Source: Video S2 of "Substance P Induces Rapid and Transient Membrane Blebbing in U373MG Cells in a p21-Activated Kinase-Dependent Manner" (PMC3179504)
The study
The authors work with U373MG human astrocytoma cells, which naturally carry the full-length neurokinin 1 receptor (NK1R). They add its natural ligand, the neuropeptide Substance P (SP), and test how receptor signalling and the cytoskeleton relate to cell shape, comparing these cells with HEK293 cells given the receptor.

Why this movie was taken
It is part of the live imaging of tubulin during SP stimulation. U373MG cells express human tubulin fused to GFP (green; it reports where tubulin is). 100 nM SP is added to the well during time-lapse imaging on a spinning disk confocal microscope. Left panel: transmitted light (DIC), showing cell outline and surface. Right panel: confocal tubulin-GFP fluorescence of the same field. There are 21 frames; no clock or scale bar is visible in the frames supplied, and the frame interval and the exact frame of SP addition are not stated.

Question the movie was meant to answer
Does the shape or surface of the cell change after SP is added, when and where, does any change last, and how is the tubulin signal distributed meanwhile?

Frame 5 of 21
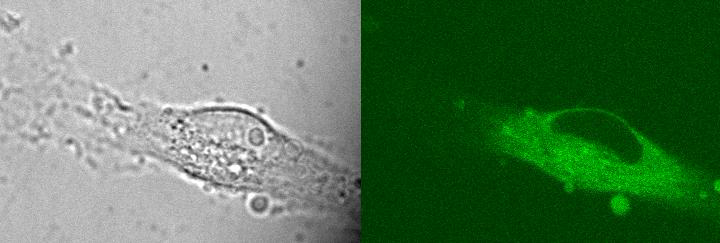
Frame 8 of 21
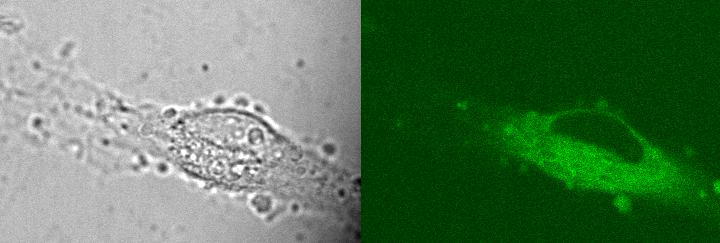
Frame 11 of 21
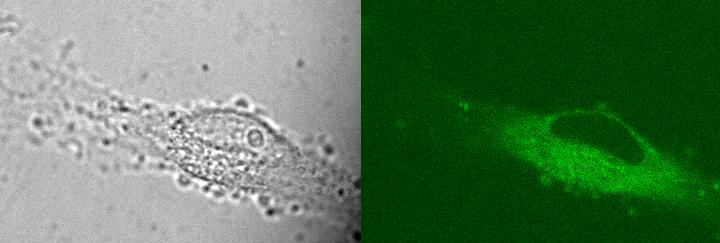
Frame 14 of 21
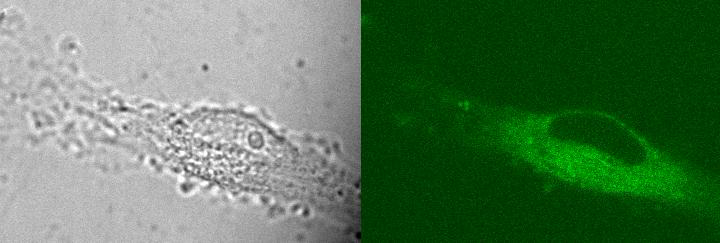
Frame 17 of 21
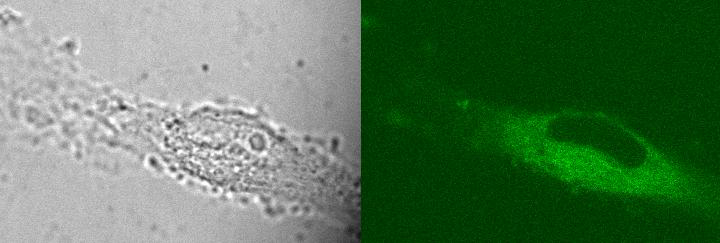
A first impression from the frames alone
The nucleus changes shape in two phases: its indentation flattens at peak blebbing, then returns deeper while the nucleus sits farther inward. Frames: in frames 1-5 the tubulin-free nuclear outline is indented on its granular side. Around frames 8-11 that border is nearly straight and the end toward the fainter process looks fuller. From about frame 12 the indentation returns, and by frames 18-21 the nucleus is distinctly bean-shaped. The notes describe the expansion and the late bend but not the reversal. Established: the nucleus is mechanically coupled to actomyosin and microtubules, and perinuclear crowding often indents it. Inference: early contraction and pressure may push cytoplasm away from the indentation or tilt the nucleus, and repacking of the perinuclear organelle and microtubule-organising region may re-indent it later. A change in the confocal section through a tilted nucleus is the main alternative.

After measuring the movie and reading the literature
One nucleus shifts end by end during blebbing
In the one cell filmed, after Substance P the two ends of the nucleus moved inward one after the other, so its outline in the imaged slice lost a little of its dent and then became clearly bean-shaped; whether the nucleus itself bent in three dimensions, and why, is untested.

The tests that would settle this finding cannot be run: there is no z-stack, nuclear label, vehicle movie or inhibitor movie with this tubulin reporter. Everything below is one cell, 1 of 1 with a traceable U373MG nucleus.

In that cell the dark, tubulin-free nuclear outline does change after Substance P. Its border facing the granular cytoplasm starts bowed inward by about 6 pixels, falls to about 4.5 around frame 11, when blebbing is strong, and reaches about 8 by frames 18-21. A separate fit gives about 4.9, then 2.9 at frame 9, then 7.5, with noise near 0.5. The late bend is secure. The early flattening is small: a coarser measure barely sees it, the dark nuclear line in transmitted light does not clearly resolve it, and the measures differ on the flattest frame.

The first description needs changing. The middle of the border is not pushed out and pulled back; it moves inward and stops. The end near the faint process moves first, and the other end stays still until about frame 13. I tested this in the transmitted-light image, which does not depend on the tubulin slice. The order repeats there: the left border has moved 3.5 pixels by frame 11, while the nucleolus end hardly moves until frame 10 and then shifts 6. Granules deeper in the cell move about 1 pixel or less. So displacement of the nucleus is seen. This counts against the proposed cytoplasmic push and re-indentation.

True bending is not shown. On the left, transmitted light shows only about half of the confocal shift. The nuclear section grows 20 per cent, the upper tubulin rim fades late, and transmitted-light texture peaks briefly at frame 10, as a small focus change might do. The still specks may be dirt on the optics. My reading is real displacement plus a changing slice; contraction as the cause is inferred.

It repeats in 0 of 3 other movies. Only the HEK293 movie could be checked; there nuclei shrink in section as cells round and leave focus, without this cycle.

The paper's text does not mention the nucleus. Figure 5A shows this cell and its late bend without comment; Figures 1 and 6 add nothing on it. Nuclei deforming with contraction are known, most closely in beating heart cells, and glioma nuclei are known to be moved by the cytoskeleton. What remains new is the end-by-end order in one cell.

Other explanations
1. Section change only (tilt, rise or refocus; 3D shape and position unchanged). For: +20% area and late rim fading, DIC texture peak at frame 10, left motion larger in confocal than DIC, focus loss in S3. Against: border and nucleolus move in DIC relative to nearly still granules. Tilt of an unbent nucleus remains open. Probability 0.2.

2. Pressure pushes cytoplasm off the dent, then an organelle/microtubule centre re-indents it. For: the dent faces the granular zone. Against: the middle never moves back out; deep granules move only 0.2-1.2 px; no microtubule centre is resolved. Probability 0.1.

3. Segmentation or bleaching artefact. For: the coarse sagitta and DIC line barely show the dip. Against: three thresholds, a separate fit and DIC tracking agree on the order of movement. Probability 0.05 for the whole pattern; higher for the dip alone.

Spontaneous drift not caused by Substance P overlaps with all of these and cannot be excluded: about 4 baseline frames and no vehicle.

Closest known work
Nearest opened: PMC12611788 (passages). Beating cardiomyocytes pass contraction to the nucleus, which shortens, widens and recovers. Same: live nuclear deformation with cell contraction. Differs: muscle, electrical pacing, no ligand, no one-sided dent.

PMC3972233 (passages): glioma nuclei moved by actomyosin and microtubules. Differs: spontaneous oscillation, no ligand, no dent.

PMC5507932 (passages): actomyosin, vimentin and microtubules set nuclear shape in mesenchymal stem cells. Differs: no acute ligand response.

PMC3443220 (passages): Substance P blebbing in HEK293-NK1R; nuclei only a flow cytometry marker.

PMC6893293 (abstract opening only): acute contraction in Drosophila cells.

Left as new: only the end-by-end order during Substance P blebbing, in one cell. Nine title/abstract searches found no paper on nuclear shape in NK1R blebbing; that is a limited search.

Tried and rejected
First speck tracking used wrong coordinates; redone. Coarse sagitta too blunt for the dip, but its weak result is reported. DIC darkest-line tracing jumps between features (s = -28, -15 and 15), so patch tracking was preferred. HEK nuclear areas by threshold after frame 9 are unreliable (bright neighbour, focus loss), used only qualitatively. S1 and S4 nuclei inspected but not traced. Stage drift and bleaching rejected as main causes; section change not rejected.

